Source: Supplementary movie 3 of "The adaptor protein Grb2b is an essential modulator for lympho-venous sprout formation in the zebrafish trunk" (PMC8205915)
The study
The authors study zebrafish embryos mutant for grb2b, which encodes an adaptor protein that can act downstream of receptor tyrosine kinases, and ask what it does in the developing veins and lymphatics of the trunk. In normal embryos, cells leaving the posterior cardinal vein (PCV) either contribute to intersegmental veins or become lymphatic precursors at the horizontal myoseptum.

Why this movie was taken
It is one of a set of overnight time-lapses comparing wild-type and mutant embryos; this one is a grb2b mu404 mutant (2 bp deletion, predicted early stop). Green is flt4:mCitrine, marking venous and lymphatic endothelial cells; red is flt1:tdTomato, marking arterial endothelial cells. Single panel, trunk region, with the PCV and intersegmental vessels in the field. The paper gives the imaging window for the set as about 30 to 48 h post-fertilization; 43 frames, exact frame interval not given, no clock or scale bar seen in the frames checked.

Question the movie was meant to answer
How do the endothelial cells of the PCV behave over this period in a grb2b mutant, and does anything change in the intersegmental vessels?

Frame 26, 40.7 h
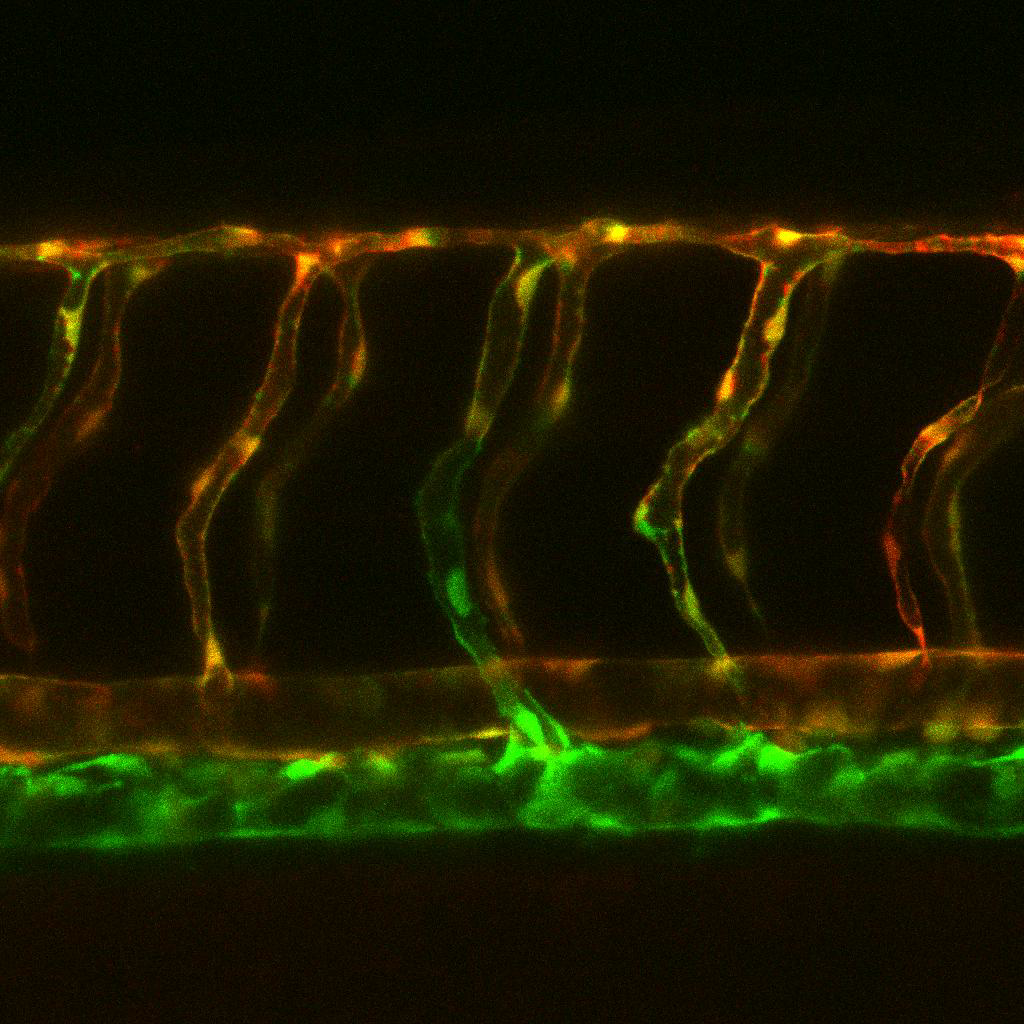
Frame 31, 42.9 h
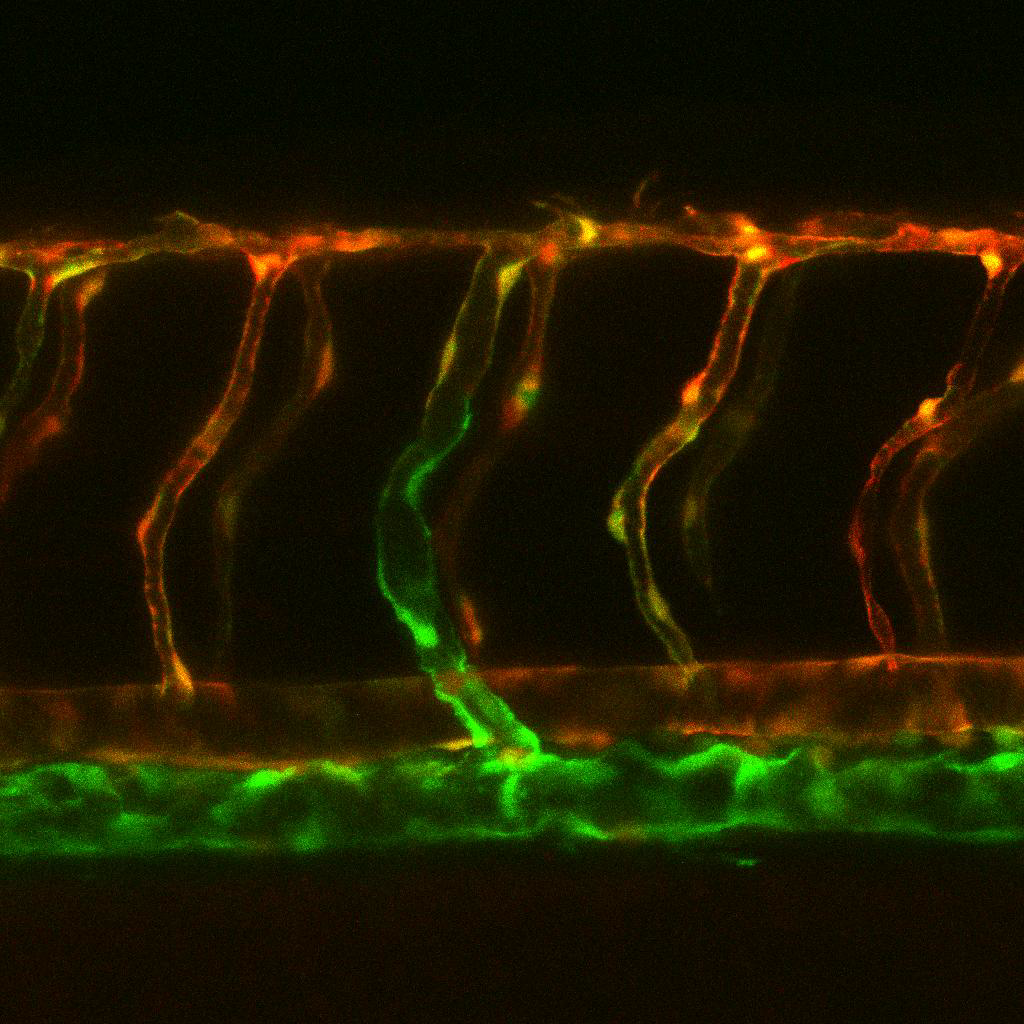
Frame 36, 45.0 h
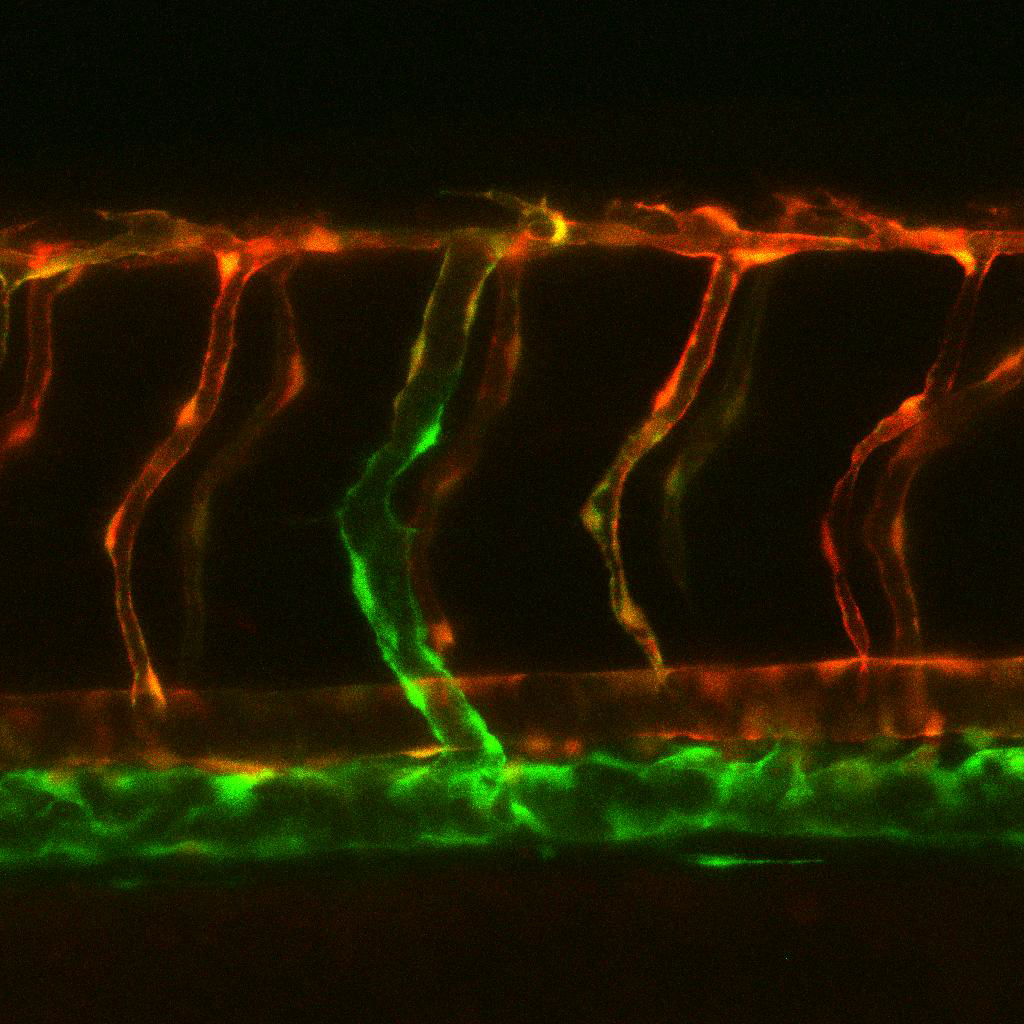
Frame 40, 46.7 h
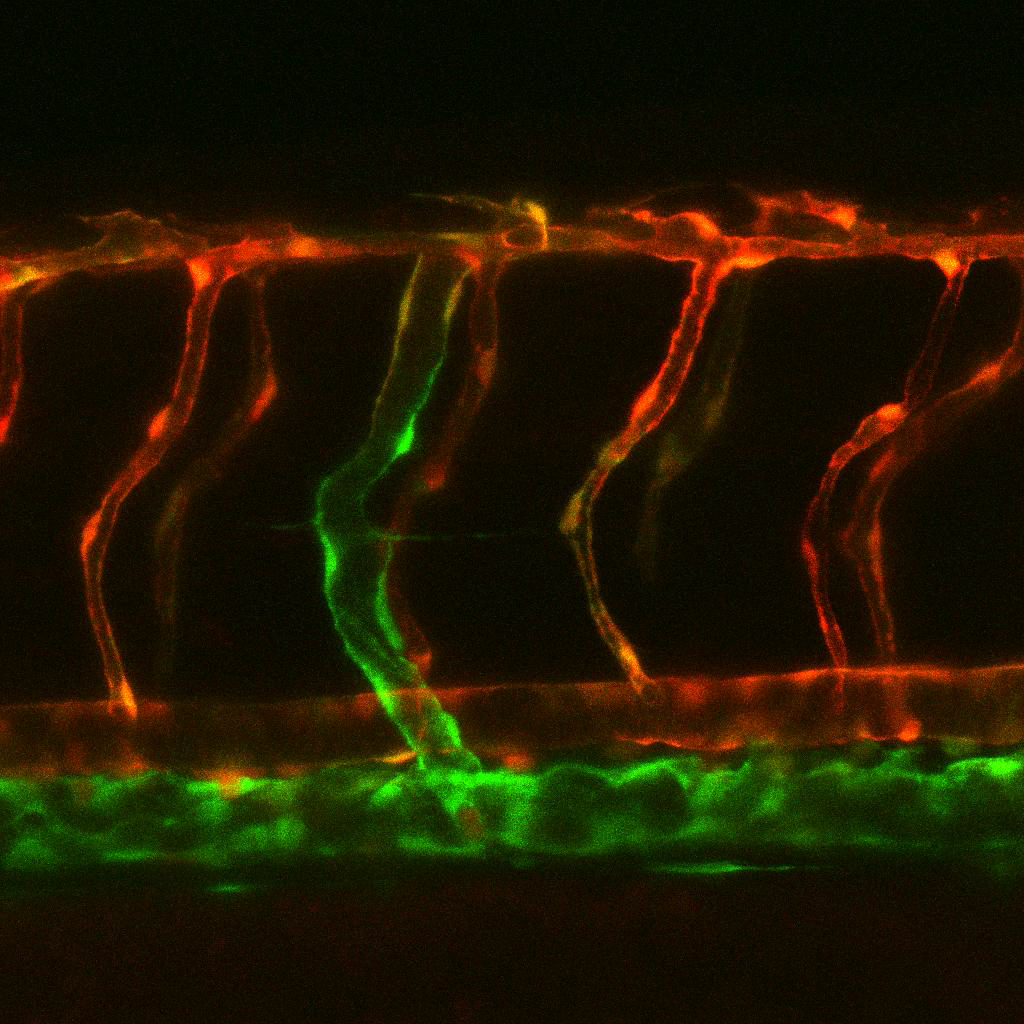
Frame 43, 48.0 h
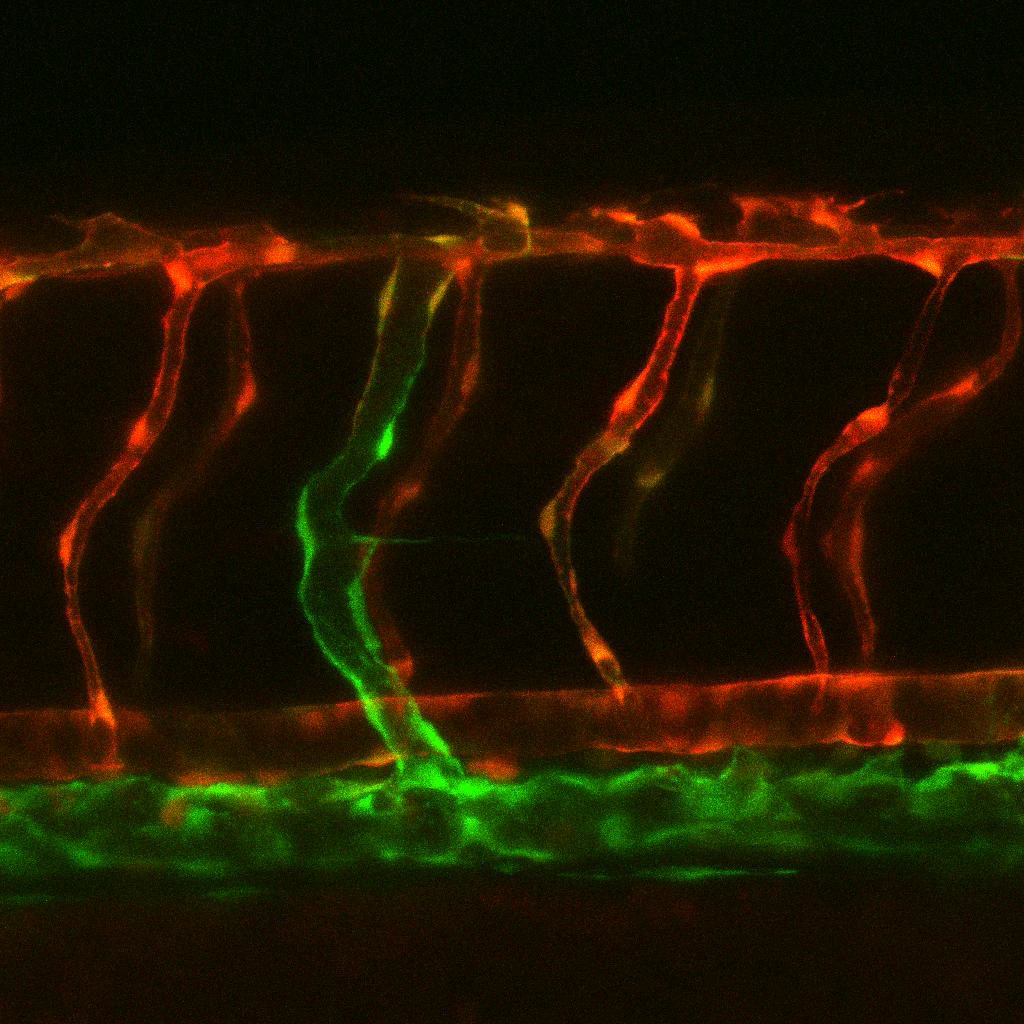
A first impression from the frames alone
A very long, straight myoseptal process persists for hours without its cell body following. Seen: a thin mCitrine-positive process extends mainly between 45.0 and 45.9 h, reaches almost to the next ISV's bend and persists to 48.0 h. A shorter one points the opposite way and fades. Its root thickens, but the flt4-high body stays in the vessel wall. Established: the myoseptum guides lymphatic precursors. Inference: guidance and protrusion may work while detachment or body translocation fails when Flt4-Erk output is low. A late-arriving cell that would leave after 48 h fits as well.

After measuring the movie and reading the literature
Late vein sends a long, thin myoseptal process
In one zebrafish embryo lacking Grb2b, the single newly formed vein in view sends a hair-thin process along the muscle midline almost to the next vessel, and no cell leaves the vein before the film ends at 48 h; bright cell bodies had been moving up the vein wall, so the film cannot tell a late cell from one that fails to leave.

In normal embryos, cells leaving the cardinal vein either turn an intersegmental artery into a vein or travel along the horizontal myoseptum as lymphatic precursors. Whether the cell here is late or has failed to leave cannot be tested: that needs imaging past 48 h, a nuclear marker and more embryos. What follows rests on one process from one vein in one grb2b mutant.

The process is real. It begins as a nub on the right wall at about 43.3 h, spreads at about 45.0-45.9 h, and over frames 39-43 covers 130-160 px of a 160-166 px gap to the next vessel. It is flt4-positive, shows no real flt1 signal, moves with the drifting vessel and bends near its tip, so it is not a scan artefact. A shorter one points the other way and falls below detection in the last frame. The root brightens without resolvable widening.

No body is outside the vessel at 48 h, as the first reader said. But bodies are not immobile. A bright body on the left wall climbs from about 111 px below the process level to about 10 px, mostly between frames 35 and 41, then levels off. On the right wall, which probably owns the long process, signal extends upward along a bright line to the root, yet its main peak stays flat from frame 38. So translocation inside the wall works; exit was not seen.

Wild type also sends a faint, interrupted tip ahead of a thick process. There, 3 of 3 measured processes thickened within about 1-6 frames. The mutant process is still thin 11 frames after its nub. The left body reached the myoseptum while its own process faded. Both facts count against a simple late arrival, though differences between embryos could explain them.

I still favour a late sprout cell cut off by the end of imaging (about 0.5), because lymphangioblasts are known to emerge late from remodelled veins (PMC6737902). A non-lymphatic exploratory protrusion (about 0.25) and impaired exit (about 0.2) remain open. Mutants average about one precursor per embryo, and precursors tied to veins are known in vash1 morphants (PMC7904002). Nothing here measures Flt4 or Erk.

The paper shows the process in Fig. 6e''' and draws a short spike in f''' without comment; it discusses myoseptal protrusions only after dll4 knockdown. This is a true, unremarked detail and a modest new case of a known kind. What is new is one long-lasting process from a vein in this mutant, not a demonstrated block.

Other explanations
1. Uncoupling: guidance and protrusion intact, exit from the vein slowed or blocked at low Flt4-Erk output (first reader). About 0.2. For: slower than 3 of 3 wild-type processes; left body at the myoseptum without leaving; mutants average about 1 PL per embryo against about 19 in wild type (Suppl. Fig. 3a). Against: bodies do translocate within the wall; no frame after 48 h; Erk not measured in this cell; n = 1.
2. Exploratory protrusion from a venous ISV cell that is not a lymphatic precursor, comparable to persistent ISV protrusions toward the myoseptum after dll4 knockdown (Fig. 8d-e). About 0.25. For: very thin, two-sided, left one fades. Against: the dll4 ones are often flt1-positive and thick; this one shows no real red.
3. Non-endothelial or passive line, or artefact. About 0.05. Against: grows from a wall nub, two sides at different heights, moves with the vessel.

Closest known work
PMC6737902 (opened by passages), nearest: lymphangioblasts occasionally emerge and disconnect from a remodelled vein at a later time, credited also to Isogai 2003. Same: precursor-like cell from a vein at the myoseptum. Differs: not this mutant; disconnection completed; no thin process or lag in the passages read. What remains new is one instance of a near-segment-long thin process persisting from a vein in a grb2b mutant.
PMC7904002 (opened by passages): vash1 morphants have few PLs, frequently connected to venous ISVs, with ISV-to-ISV shunts at the myoseptum. Differs: other gene, bodies out, overproliferation.
PMC8205915 (source, opened): draws this process without comment; dll4-knockdown protrusions.
PMC10900589 (opened by passages): sorbs1 mutants, slow venous sprout connection and fewer PLs; no such process in the passages read.
PMC9042226 and PMC6516831: search results only.

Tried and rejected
Scan-line or codec artefact: rejected by growth, curvature and co-movement. Splices, repeats: none. First ridge detector was too noisy near vessels. The second missed the visible line at frames 36-38 under its continuity rule; no claim rests on those zeros. First wall kymograph mixed the two walls and was replaced by one aligned to the root; it has some failed rows near and above the root. Root x and y positions were hand-read. Absolute micrometre scale not recovered, so lengths are pixels and gap fractions. Wild-type lags are partly by eye, at fixed x positions in a drifting movie with an unstated interval; at 110 px the first wild-type process stayed faint for about 3 frames. The aISV spur in mutant movie 2 (frames 27-36) stays short and is arterial or mixed in colour; not counted as a repeat.

